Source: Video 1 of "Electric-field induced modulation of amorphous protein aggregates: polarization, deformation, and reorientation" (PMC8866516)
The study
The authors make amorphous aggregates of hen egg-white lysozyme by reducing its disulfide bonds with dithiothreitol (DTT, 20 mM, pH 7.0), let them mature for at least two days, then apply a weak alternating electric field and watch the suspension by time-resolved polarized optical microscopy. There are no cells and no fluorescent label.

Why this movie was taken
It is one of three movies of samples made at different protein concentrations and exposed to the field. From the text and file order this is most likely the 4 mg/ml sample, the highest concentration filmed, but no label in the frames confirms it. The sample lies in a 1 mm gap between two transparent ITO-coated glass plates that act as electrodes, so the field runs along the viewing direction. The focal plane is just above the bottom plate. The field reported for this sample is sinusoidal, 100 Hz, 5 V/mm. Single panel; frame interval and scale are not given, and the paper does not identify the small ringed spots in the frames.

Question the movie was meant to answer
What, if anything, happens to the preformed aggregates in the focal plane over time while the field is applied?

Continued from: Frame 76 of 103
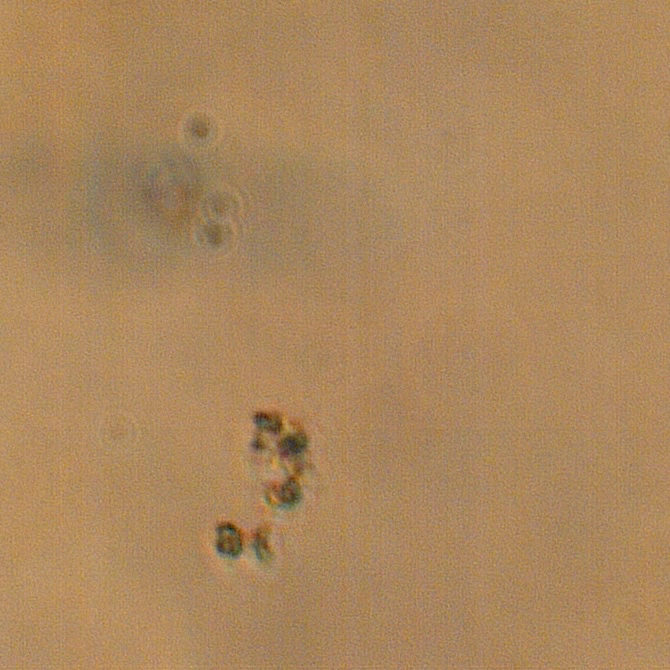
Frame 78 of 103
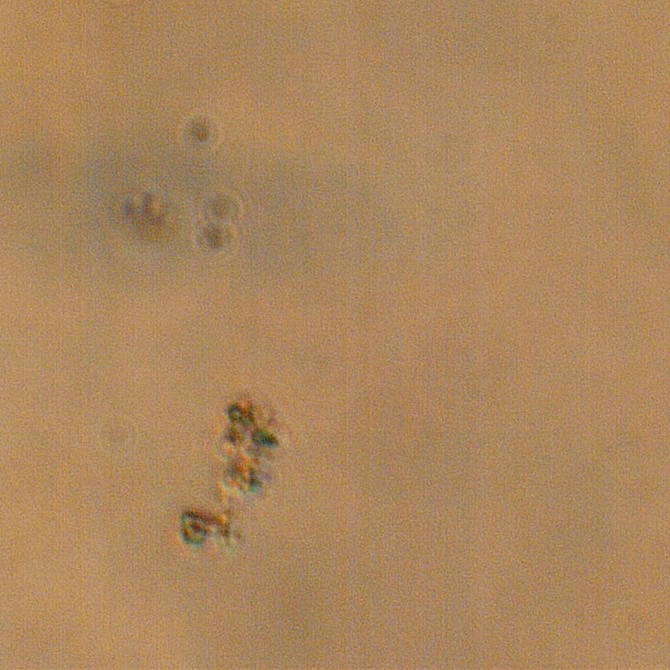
The liquid keeps pushing the large lysozyme clump sideways and slightly back toward the ringed pair, fastest in the first step. There the middle and lower lobes travel roughly one and a half times as far as the upper lobe; then the clump mainly slides. The upper-to-middle segment swings back by about as much as it turned before, while the end-to-end length barely changes. A rocking tilt or an elastic joint could do this; a failing joint should not return so readily. The middle lobe's change from dark to mottled favours tilt, and a faint trace again spans the gap to the lower lobe.

The second body sharpens into a small lumpy core, so it is nearing the focal plane. It now clearly shares the clump's sideways drift, which could include stage drift, while their opposing motion brings them closer. They are still far apart, so flow explains this better than attraction: side-by-side dipoles induced along the viewing direction should repel.

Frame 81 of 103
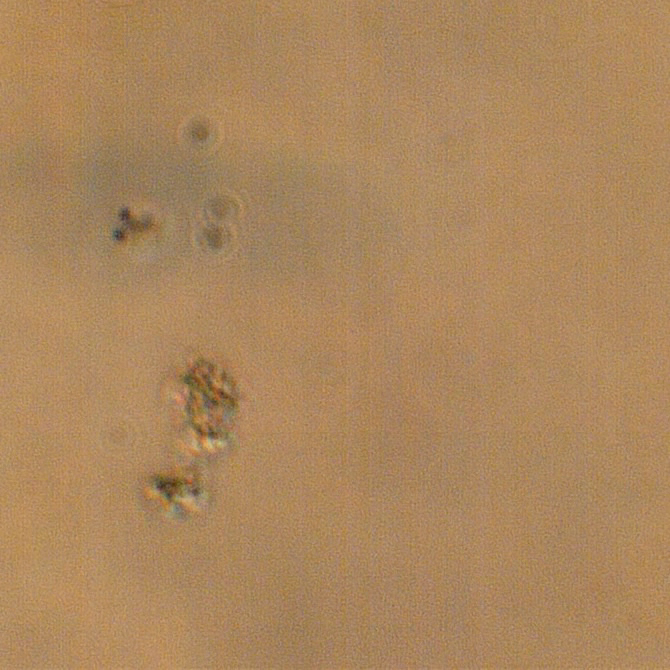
The large lysozyme clump is probably rolling about its long axis, or tilting, as the liquid carries it sideways and back toward the ringed pair. It travels roughly a third of its length, and its lower lobe lags sideways in the first step, surges in the second and slows again. The crescent ends a few degrees more upright with its length nearly unchanged.

The upper and middle lobes' separate dark grains give way to one finely mottled mass, while the lower lobe's dark-rimmed square becomes a wedge. A different face or depth of the same open packing would explain this; real compaction should also shorten the clump. The gap to the lower lobe does not widen, so the joint probably holds.

The second body resolves into a few dark grains as the clump softens, which vertical motion or a small focus change could cause. It drifts sideways the same way, but much less, and hardly advances toward the clump. Their approach is therefore mostly the clump's travel, giving no clear sign of mutual attraction.

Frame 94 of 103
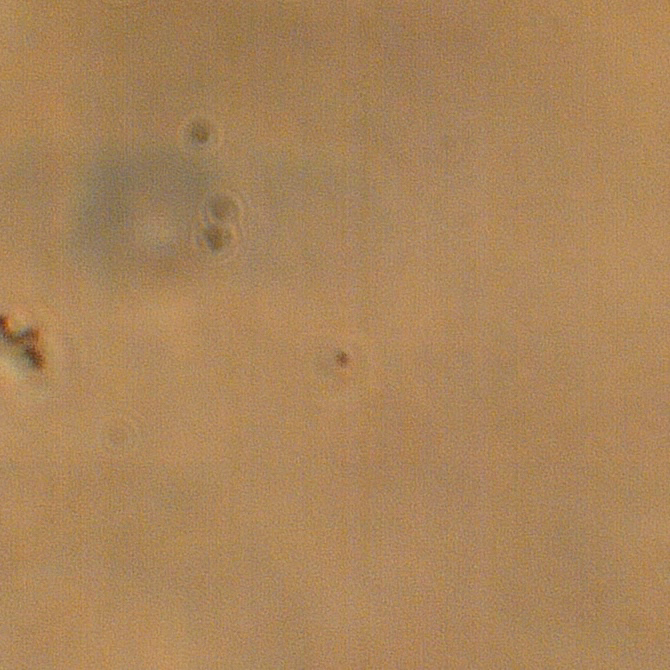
The smaller lysozyme body now turns around and joins the large clump in the same stream, so the counterflow between them ends. At first it only drifts sideways, close to best focus, while the large clump keeps moving sideways and back toward the ringed pair and closes over a third of the gap. Then the smaller body brightens and moves back past the level of the pair, keeping pace, and the gap stops shrinking without contact. It turned as it crossed focus, as the large clump did, which fits both being lifted in turn from an outgoing stream into a return one. Shared flow, perhaps with stage drift, explains the steady gap most simply, although weak dipole repulsion cannot be excluded.

The clump's upper mass broadens into a softer mosaic, while the lower lobe stays at nearly the same distance, so the joint holds. The smaller body turns from a three-grained fork to a dark pair of grains, then to an upright, brighter shape. Both are probably rolling or changing height, not swelling.

Then both vanish in a single frame, much too fast for their earlier drift. A dark, jagged aggregate, a lone grain and a large diffuse ring appear instead. A stage shift, refocus or cut is likelier than breakup, and the newcomers cannot be called fragments.

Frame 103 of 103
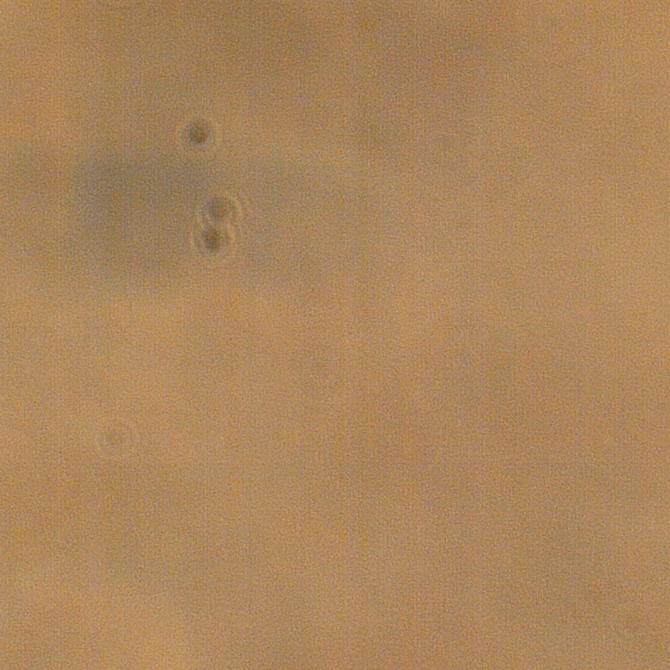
The liquid carries three lysozyme bodies sideways in the same sense, but in two streams. The jagged aggregate enters fully and travels toward the lower side of the ringed pair, and the lone grain keeps a broadly similar pace, also edging back toward the pair's level. The diffuse ring, probably a clump at another height, passes the pair about twice as fast, edges the other way, and overtakes the grain. Their unequal speeds and diverging paths rule out a stage shift alone and fit sheared layers of flow. The ring and the grain overlap, but contact is not shown.

The aggregate and grain turn from dark to bright-centred together, while the ring contracts and darkens as it nears focus. Outgoing bodies narrowing toward focus and returning ones spreading beyond it is the same arrangement seen throughout, although a focus change could contribute. The aggregate also turns without shedding pieces.

All three then vanish in a single frame, too fast for their drift, leaving only the optical spots. A refocus, stage shift or cut is likelier than dissolution. Overall, the movie shows aggregates carried and turned largely intact, with no demonstrated breakup, alignment or field-driven assembly. Whether the field drives the flow needs a field-off control.

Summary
Reduced lysozyme loses its native fold, and the exposed chains stick together into irregular, disordered clumps. In this suspension, circulating liquid carries and turns those clumps; times are frame numbers, since no interval is given. A small particle (1–14) and then a compact clump (1–31) move outward, pass through focus, and return toward the ringed spots, which stay fixed and probably lie in the optics. A dense population of grains and crooked chains appears only in frames 38–39, probably a settled layer seen by refocusing. From frame 40 a large clump dominates. It drifts outward past the spots while other bodies move the opposite way (42–61). Near best focus (70–74) it proves to be lobes of packed grains joined by thin strands. There it reverses, and it then rocks, rolls and returns (72–93); a smaller body makes the same turn slightly later (68–93). Three other bodies drift through before the last frame empties abruptly. Stage or focus changes probably explain the sudden jumps.

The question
This movie answers the question partly. Preformed aggregates are carried, turned and tilted, and cross the focal plane as they reverse direction (1–31, 68–93). Those crossings run from dark to bright, the opposite of bodies landing on the plate in the study's other two movies, so here bodies are probably rising through the plane. The large clump stays connected as far as can be seen, without visible shedding, capture of a grain, lasting alignment or progressive gathering. Its sharper, more separated lobes between frames 61 and 74 are best explained by focus and tilt, but slow loosening cannot be excluded. The empty stretch before frame 38 and the empty last frame are not evidence of dissolution. Without a field-off period, replicate fields, or a known stage and focus record, the movie cannot show that the field causes the motion.

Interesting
1. The large clump looks hierarchical: dense grains form lobes, and a thin strand links the lower lobe (70–78). Its rocking hints at a flexible joint that could set where breakup begins. The lobed structure is fairly certain; flexing is uncertain because tilt looks similar. Three-dimensional imaging under controlled shear, with varied ionic strength, would test it.

2. Bodies move outward on one side of focus and back on the other, turning as they cross it, which suggests a circulating roll that controls how often aggregates meet. The opposing motion is well supported; the upward sense is inferred and the cause is unknown. Alternating voltage does drive vortices between opposed electrodes when one is patterned (PMC12514429), but these plates are described only as coated, and heating could also make a roll. Inert tracer beads at several heights, with the field switched on and off, frequency and voltage varied and temperature monitored, would separate the two.

3. A small grain probably crosses the large clump without being captured (51–61). Mature surfaces might have few free sticky sites, or the two may simply pass at different heights. Confidence is low. Tracking many encounters in three dimensions, for young and mature aggregates at different salt concentrations, would measure sticking per true contact.

